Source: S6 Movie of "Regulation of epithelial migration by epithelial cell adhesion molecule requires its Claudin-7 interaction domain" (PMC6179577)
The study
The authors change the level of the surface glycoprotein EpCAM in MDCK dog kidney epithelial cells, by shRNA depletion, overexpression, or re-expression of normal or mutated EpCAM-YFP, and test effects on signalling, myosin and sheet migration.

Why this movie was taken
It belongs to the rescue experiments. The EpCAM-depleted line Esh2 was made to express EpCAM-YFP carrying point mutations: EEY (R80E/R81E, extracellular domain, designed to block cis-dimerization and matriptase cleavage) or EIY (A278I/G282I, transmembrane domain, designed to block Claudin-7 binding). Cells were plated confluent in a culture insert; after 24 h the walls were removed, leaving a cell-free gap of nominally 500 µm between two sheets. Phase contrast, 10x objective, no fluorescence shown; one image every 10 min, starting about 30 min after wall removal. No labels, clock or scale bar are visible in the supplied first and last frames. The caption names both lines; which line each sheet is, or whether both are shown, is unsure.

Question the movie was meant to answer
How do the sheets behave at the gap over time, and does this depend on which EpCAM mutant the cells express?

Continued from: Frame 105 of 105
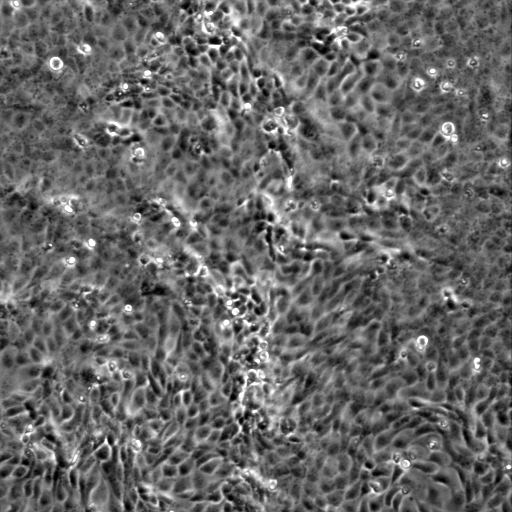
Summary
Cells in both epithelial sheets advanced behind thin fans, probably lamellipodia pulling through cell-cell junctions, while cells behind supplied the advancing edges. Myosin, cadherin and EpCAM were never visible, so their roles are inferred. Times run from the first image, about 30 minutes after wall removal. By 2 h the left sheet had grown a multicellular finger, while right-sheet cells mostly swirled or slid along their edge. By 4.3 h the left sheet led along a broad front and its finger had advanced about 180 µm, against about 60-75 µm for the right bulge. The right sheet recruited its border piecemeal. Its speed rose to about four fifths of the left's between 6.3 and 7.8 h, but it never made up the distance: by 7.8 h the left border had advanced about 225 µm on average and the right about 110 µm. The sheets touched at about 8.3-8.7 h, zipped outward from that contact, and sealed the last opening at about 13.5 h, probably through crawling and tissue push, with possible edge contraction. Migration did not stop. Until 17.3 h cells crowded, buckled and sheared, and much of the seam shifted toward the left sheet.

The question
The movie answers the question partly. It shows clearly how this gap closes: uneven, multicellular advance (frames 14-48), contact and zipping (55-76), the last closure (79-85), then continued flow with a visible seam (92-105). The sheets differ about twofold in distance before contact, but which is EEY and which EIY is not shown. In all five companion movies, each captioned as comparing two lines, one sheet also out-advances the other, by about 1.5-5 times in 7.8 h, so the lines probably face each other across the gap here too. In the wild-type EpCAM-YFP rescue movie, captioned as slowing migration, the slower sheet gains about 30 µm and the faster about 160 µm in that time, and a gap remains at 17 h. Both sheets here advance further, so these mutants may lack the slowing effect, and one more than the other. With one field per comparison this is only suggestive: density, edge damage or local flow could also explain it. The movie says nothing direct about dimerization, matriptase cleavage or Claudin-7 binding.

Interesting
1. The seam persists and, from about 13.7 to 17.3 h, its middle moves roughly 40 µm toward the left sheet. Between MDCK sheets of one type, the denser one displaces the other (PMC9276766). Right-sheet cells look slightly smaller around 12.5 h, but not consistently later, so density is only one candidate. The movement is clear, the cause uncertain. Test: differently labelled sheets, same-line pairs and matched densities, with traction and stress mapping.

2. The right sheet's upper bay holds its curved apex within about 5 µm from 7.8 to 10.7 h, although concave stretches of a gap edge normally advance fastest and carry the strongest cable (PMC4510701). For about 2 h of this time (7.8-10 h), cells deep behind flow away from the gap, so rearward pull may balance the cable; weak protrusion is the alternative. I am sure of the stall, unsure why. Test: image myosin and actin, and cut the edge or the cells behind it with a laser.

3. Smooth swellings appear and flatten within tens of minutes after closure. They may be compressive buckles or fluid-filled domes; domes would be notable because Claudin-7 is a tight-junction protein. I am fairly sure they are transient, unsure of type. Test: confocal cross-sections, ouabain to block pumping, and permeability measurements in each mutant line.

